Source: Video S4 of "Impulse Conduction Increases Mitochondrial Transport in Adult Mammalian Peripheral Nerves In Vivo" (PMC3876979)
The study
The authors expose the saphenous nerve of living, anaesthetised adult mice, image mitochondria in its sensory axons by confocal time-lapse, and compare unstimulated, sham-stimulated and electrically stimulated nerves.

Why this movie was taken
It is the example of low-frequency stimulation. The nerve was desheathed and stimulated proximally, at the groin; conducted compound action potentials were recorded distally, at the ankle. The caption heading says 1 Hz but its text says 50 Hz; 1 Hz fits the main text and file order. Red is TMRM, a dye taken up by polarised mitochondria; it also labels Schwann cell mitochondria. Single red channel, one panel, several axons running horizontally; the foot is to the right (anterograde), the cell bodies to the left. The mouse's genotype is not stated for this movie. 50 frames, about 1.97 s apart, clock 0 to 98 s. Scale bar 10 µm.

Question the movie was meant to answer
How do the mitochondria in axons behave during stimulation: do they move or not, and if so how many, in which direction and how fast?

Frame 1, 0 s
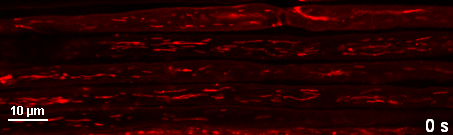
These are sensory axons of the saphenous nerve, running side by side in a living mouse, each several micrometres wide and probably myelinated. The uppermost fibre narrows abruptly at what looks like a node of Ranvier, where the action potential would be regenerated. Each spike lets in sodium, and the pumps that expel it consume ATP, supplied partly by local mitochondria. From other work, most axonal mitochondria are parked at any moment, while a minority travel along microtubules, carried toward the foot by kinesin-1 and toward the cell body by dynein. Calcium can halt them through the adaptor Miro. The experiment asks whether firing, here probably at 1 Hz, changes how many move, in which direction or how fast.

At clock 0 the mitochondria are polarised enough to hold TMRM. They appear as short rods and threads up to several micrometres long, mostly aligned with the axon, as expected for organelles lying along microtubules. They are unevenly spread, with crowded stretches beside sparse ones, partly because the optical section cuts each fibre at a different depth. Some bright clumps, such as those at a fibre edge and beside the constriction, may belong to Schwann cells. One frame cannot separate parked from travelling mitochondria; at typical speeds of around 1 µm/s, a traveller would advance about 2 µm between frames.

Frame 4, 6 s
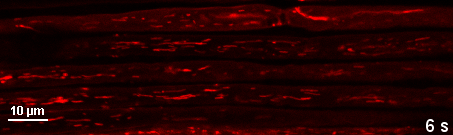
Mitochondria are travelling in both directions, while most stay parked. In the third axon from the top, one short mitochondrion slides past a stationary neighbour toward the foot, and another comes into view near the bright cluster and advances beside a long thread. Each covers roughly 1.5 µm per frame, about 0.8 µm/s, which fits kinesin-1 transport. In the fourth axon, two short mitochondria go the other way, as dynein cargo would: one runs about 10 µm toward the cell body in these 6 s, near 1.7 µm/s, and one nearer the foot covers about 6.5 µm. The long threads beside them keep their positions, so these organelles are moving within the axons rather than with the whole nerve.

The parked mitochondria are probably held by docking proteins or lack engaged motors. Several of them dim or change outline in place, more likely because the focal plane shifts slightly than because they depolarise. Both transport systems therefore run during stimulation, but without an unstimulated comparison these travellers cannot show whether firing altered their number or speed.

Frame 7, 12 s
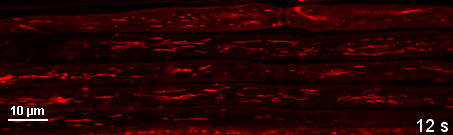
Transport continues in both directions over these 6 s, in which 1 Hz stimulation would have delivered only about six impulses. In the third axon, two short mitochondria each advance about 6 µm toward the foot, near 1 µm/s, one along a long thread and one ahead of it, and a fainter one nearer the foot covers about 4 µm. In the fourth axon, the fast retrograde mitochondrion runs another 7 µm toward a dense cluster, two more set off toward the cell body near 1 µm/s or faster, and one heads the opposite way at about 0.7 µm/s. Kinesin-driven and dynein-driven cargo thus share one axon. The rods and threads around them hold position, as docked organelles would.

In the second axon no mitochondrion visibly travels. Its rods brighten and sharpen in place around 12 s, as do threads in several other axons, while the thick curved structure beside the node fades. Such shared, opposite changes are likelier to reflect a slight focal shift than a gain in membrane potential, and mitochondria that appear this way are not arrivals.

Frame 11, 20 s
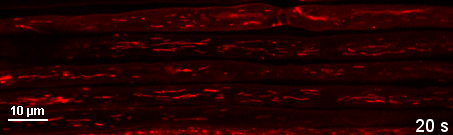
Opposing traffic passes within the fourth axon. Between 14 and 18 s, a mitochondrion coming from the foot side overlaps one heading toward the foot, and by 20 s they have separated on the other's side, so overlap here means passing rather than fusion. Another retrograde mitochondrion covers about 7.5 µm in these 8 s, near 1 µm/s, and one nearer the foot moves about 4 µm the same way before pausing. The fast retrograde runner is lost at the dense cluster around 16 s. A short mitochondrion is bright there from 18 s and stays put; it may be that runner parking, or a resident becoming visible.

In the third axon the movement is toward the foot. One mitochondrion creeps, then advances faster between 16 and 20 s, at roughly 0.7 µm/s, to reach a rounded pair. A faint one beyond the foot-side cluster covers about 8 µm, and another stops after about 2 µm. Starts, runs and pauses therefore differ between neighbours, as expected if each mitochondrion engages its own motors; most still do not move through about eight more impulses at 1 Hz.

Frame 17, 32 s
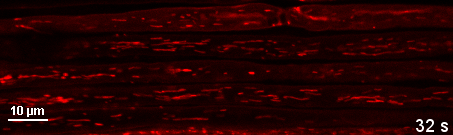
Several mitochondria travel while most stay parked through another dozen or so impulses at 1 Hz. In the third axon, one runs about 8 µm toward the foot between 24 and 32 s, near 1 µm/s, and the one that reached the rounded pair continues beyond it at about half that speed. In the fourth axon, the long-running retrograde mitochondrion covers a further 8 to 9 µm. The anterograde one there advances about 5 µm, roughly 0.4 µm/s on average, and another retrograde one resumes after 28 s, following a pause of about 10 s.

Some parked mitochondria also switch brightness abruptly. In the third axon, a compact mitochondrion about 1.5 µm long goes from faint to very bright between 28 and 30 s without any approach and stays put, while an oblique thread there is gone by 22 s. In the fourth axon a bright rod drops to about half by 26 s. Neighbours barely change, which argues against a field-wide focal shift. A change in the organelle's own membrane potential would do this, and spontaneous transient depolarisation of single mitochondria is known elsewhere (PMC8278022). A small local depth change remains possible, and nothing here points to an axon-wide response to firing.

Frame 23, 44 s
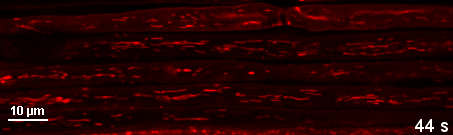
Directed transport is brisk through roughly another dozen impulses at 1 Hz. In the fourth axon, the long-running retrograde mitochondrion threads between parked rods, pauses for about 2 s near 40 s and still covers about 11 µm, averaging 0.9 µm/s. A second runs about 6 µm toward the cell body and stops beside a parked mitochondrion by 38 s. A third, nearer the foot, waits until 38 s and then moves about 6 µm the same way. Such stop-and-go movement fits dynein engaging and releasing on individual organelles. In the third axon three mitochondria move toward the foot, each by about 6 to 7.5 µm at roughly 0.5 to 0.6 µm/s; one of these stops near 42 to 44 s.

The compact mitochondrion that brightened at 30 s stays bright and in place, so it is parked. In the fourth axon, the rod that had halved recovers by 44 s without moving, while a long thread in the second axon fades out between 40 and 44 s. These unsynchronised changes are local to single mitochondria, through membrane potential or depth, rather than a shared response to firing.

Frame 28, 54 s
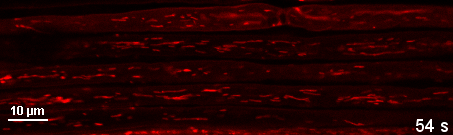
Transport slows but does not stop over about ten more impulses at 1 Hz. In the third axon, a mitochondrion heading for the foot covers only about 2 µm, pausing repeatedly beside fixed neighbours, and another ahead of it on the cell-body side continues at about 0.4 µm/s. In the fourth axon, the long-running retrograde mitochondrion moves about 5 µm, roughly half its earlier pace. One of the two that had parked together hops about 3 µm toward the cell body by 48 s and stops again, and the anterograde one restarts after 50 s. Parking is thus reversible for individual organelles.

Several parked mitochondria switch in place. The compact one in the third axon, very bright for about 20 s, drops to background between 48 and 50 s; a thread about 6 µm long in the second axon goes dark over its whole length at 50 s while the thread touching its end stays bright; and a 5 µm thread lights up in the fifth axon at 48 s. Abrupt, whole-organelle changes beside steady neighbours fit transient loss or recovery of membrane potential at least as well as movement in depth, though TMRM alone cannot separate them. There is no general depolarisation.

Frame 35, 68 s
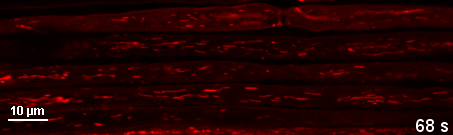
Retrograde transport continues in the fourth axon as a parked mitochondrion starts to move. About 2 µm long, it stays nearly still until 58 s, then covers about 7 µm toward the cell body by 68 s. Its mean speed is roughly 0.7 µm/s, fastest in the first step, which fits dynein pulling along microtubules. A shorter neighbour on the same track barely moves until about 60 s, edges back, then jumps about 1.5 µm between 66 and 68 s. The anterograde mitochondrion there moves about 3.5 µm before stopping, and the long-running retrograde one is lost from view after 56 s. The long threads hold position, so the nerve is not sliding. Starts by single organelles suggest individual motor engagement; spikes at 1 Hz are not shown to trigger them.

In the third axon, a very bright parked mitochondrion falls to background between 54 and 58 s, and an oblique thread lights up by 64 s exactly where one vanished at 22 s. It is thus probably the same organelle, dark for about 40 s and then visible again. Reversible loss of membrane potential is a good candidate, though a local depth change could look the same. The fifth axon dims while the fourth stays bright, so there is no general depolarisation.

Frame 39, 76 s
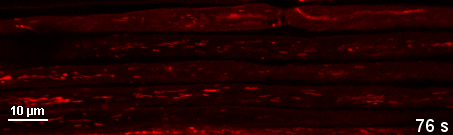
Retrograde transport continues in the fourth axon with three mitochondria. The leading one keeps sliding toward the cell body, overlapping the foot-side end of a long thread by 72 s and passing along it until 76 s; it covers about 5 µm, roughly 0.6 µm/s, which fits dynein. The shorter neighbour behind it moves about 3 µm by 72 s and then parks beside a bright fixed rod. A third, fainter one emerges beyond the threads at 74 s, ahead of both, and advances about 2 µm by 76 s. As the leading one is still visible behind it, this is a separate organelle. The long threads hold position, so overlap probably means passing, not fusion.

In the third axon, a mitochondrion runs toward the foot at about 1.4 µm/s between 68 and 72 s, then stops, and another hops about 2 µm. The oblique thread goes dark again by 72 s and compact spots light up nearby at 74 s, both in place. From about 72 s mitochondria dim in several axons at once while the dark gaps between fibres start to widen, so the optical section is probably moving away from the fibres' midline. This shared dimming is likelier to be focus than depolarisation.

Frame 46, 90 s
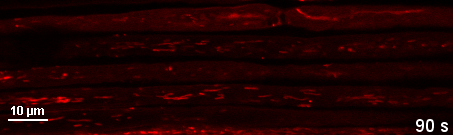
Retrograde transport in the fourth axon continues over these 14 s, or about 14 impulses at 1 Hz. The third, fainter mitochondrion runs about 16 µm toward the cell body at roughly 1.2 µm/s, passing a long fixed thread and slowing as it reaches the crowded stretch. The one that had been sliding along a thread goes about 3 µm further and parks by 84 s. It now forms the upper arm of a curved outline, while the lower arm, a thread already there, brightens in place between 82 and 86 s; the apparent join does not establish fusion. The short mitochondrion beside the fixed bright rod stays still until 86 s, then edges roughly 1 µm toward the cell body by 90 s, perhaps dynein engaging. In the third axon, a faint mitochondrion moves about 4 µm toward the foot at 0.3 µm/s.

A hooked mitochondrion in the fourth axon and a long thread in the second brighten in place without an approach, so they are not arrivals. Elsewhere threads dim in several axons as the gaps between fibres widen further. A deepening focal shift explains this better than general depolarisation, since the fourth axon's crowded stretch stays bright, and some slow travellers may be lost with it.

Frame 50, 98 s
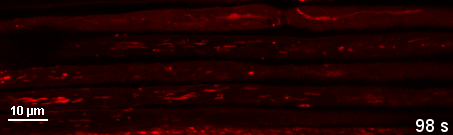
Retrograde transport persists in the fourth axon. A compact, round, very bright mitochondrion not visible at 88 s appears at 90 s beside a fixed bright pair at the fibre's edge, on the foot side, and runs 5 to 6 µm toward the cell body by 98 s. It covers about 2 µm per frame until 94 s, near 1 µm/s, then slows to less than half. Much closer to the cell body, the short mitochondrion that had edged away from its bright rod by 90 s waits until 94 s, then moves about 2 µm the same way and overlaps a thread; fusion is not established. Its earlier shift was probably a brief dynein engagement.

In the third axon, the compact mitochondrion that went dark at 50 s brightens again over 94 to 98 s at the same place. It was therefore parked all along and lost its signal reversibly, through membrane potential or depth.

Over the whole movie, most mitochondria stay parked while a minority travel at roughly 0.3 to 1.7 µm/s with pauses, almost all toward the foot in the third axon and toward the cell body in the fourth. Whether 1 Hz firing changed that traffic needs the unstimulated comparison.

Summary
Sensory axons distribute mitochondria along their length to make ATP and buffer calcium; in other work, kinesin-1 carries them toward the foot, dynein toward the cell body, and docking holds them in place. Here most mitochondria stayed parked throughout stimulation, roughly 100 impulses if the rate was 1 Hz, but a minority travelled from the first seconds to the last. In the third axon about ten ran toward the foot. In the fourth, about seven ran toward the cell body and one clearly the other way; opposing travellers met and passed. The longest run covered about 43 µm toward the cell body in the first 55 s. Others stopped for 10 to 20 s or more and set off again. Some parked mitochondria lost or regained TMRM signal abruptly in place while neighbours did not change. From about 72 s many dimmed together as the gaps between fibres widened, which a shift in focus probably explains; bleaching or some depolarisation may contribute.

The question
Most mitochondria do not move. About eleven could be followed toward the foot and about seven toward the cell body, in two of the five axons; none was traced in the others. Sustained runs averaged about 0.3 to 1.7 µm/s, consistent with motor-driven transport with pauses. Travellers pass stationary neighbours, so the nerve was not sliding. These are minimum counts, because travellers leave focus or become lost among threads. No mass arrest or mobilisation appears. The paper's unstimulated and sham example movies also show short mitochondria moving both ways, so traffic alone is not a sign of stimulation; single examples cannot show whether 1 Hz firing changed its rate.

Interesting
1. The third axon's traffic is almost all toward the foot and the fourth's mostly toward the cell body. In control mice, moving mitochondria in this nerve are mainly anterograde (PMC6160719), so the fourth axon is unusual. Its local demand may differ, or one optical section may sample only some tracks. Confidence is high for the bias here, low for the cause. Many whole axons should be followed in z-stacks before, during and after stimulation.

2. Parked mitochondria switch off and on, often within a frame or two. The compact one in the third axon is bright from 30 to 48 s, dark by 50 s and bright again by 98 s; an oblique thread there is dark from 22 to 62 s, then returns. Spontaneous transient depolarisation is known in single mitochondria (PMC8278022), and TMRM illumination can induce it in muscle cells (PMC4244163). The unstimulated and sham movies show similar reversible switching, so firing is not required. Confidence is moderate for membrane potential over a local depth change. A potential-independent matrix label with fast z-stacks would separate them.

3. A bright curved structure beside the node falls to about half by 38 to 42 s, recovers fully at 48 s, then stays near half from 52 s. It may be Schwann cell mitochondria in paranodal cytoplasm moving in and out of focus rather than responding to firing. Confidence is moderate for focus, low for identity. Schwann-specific mitochondrial labelling and z-stacks would test this.

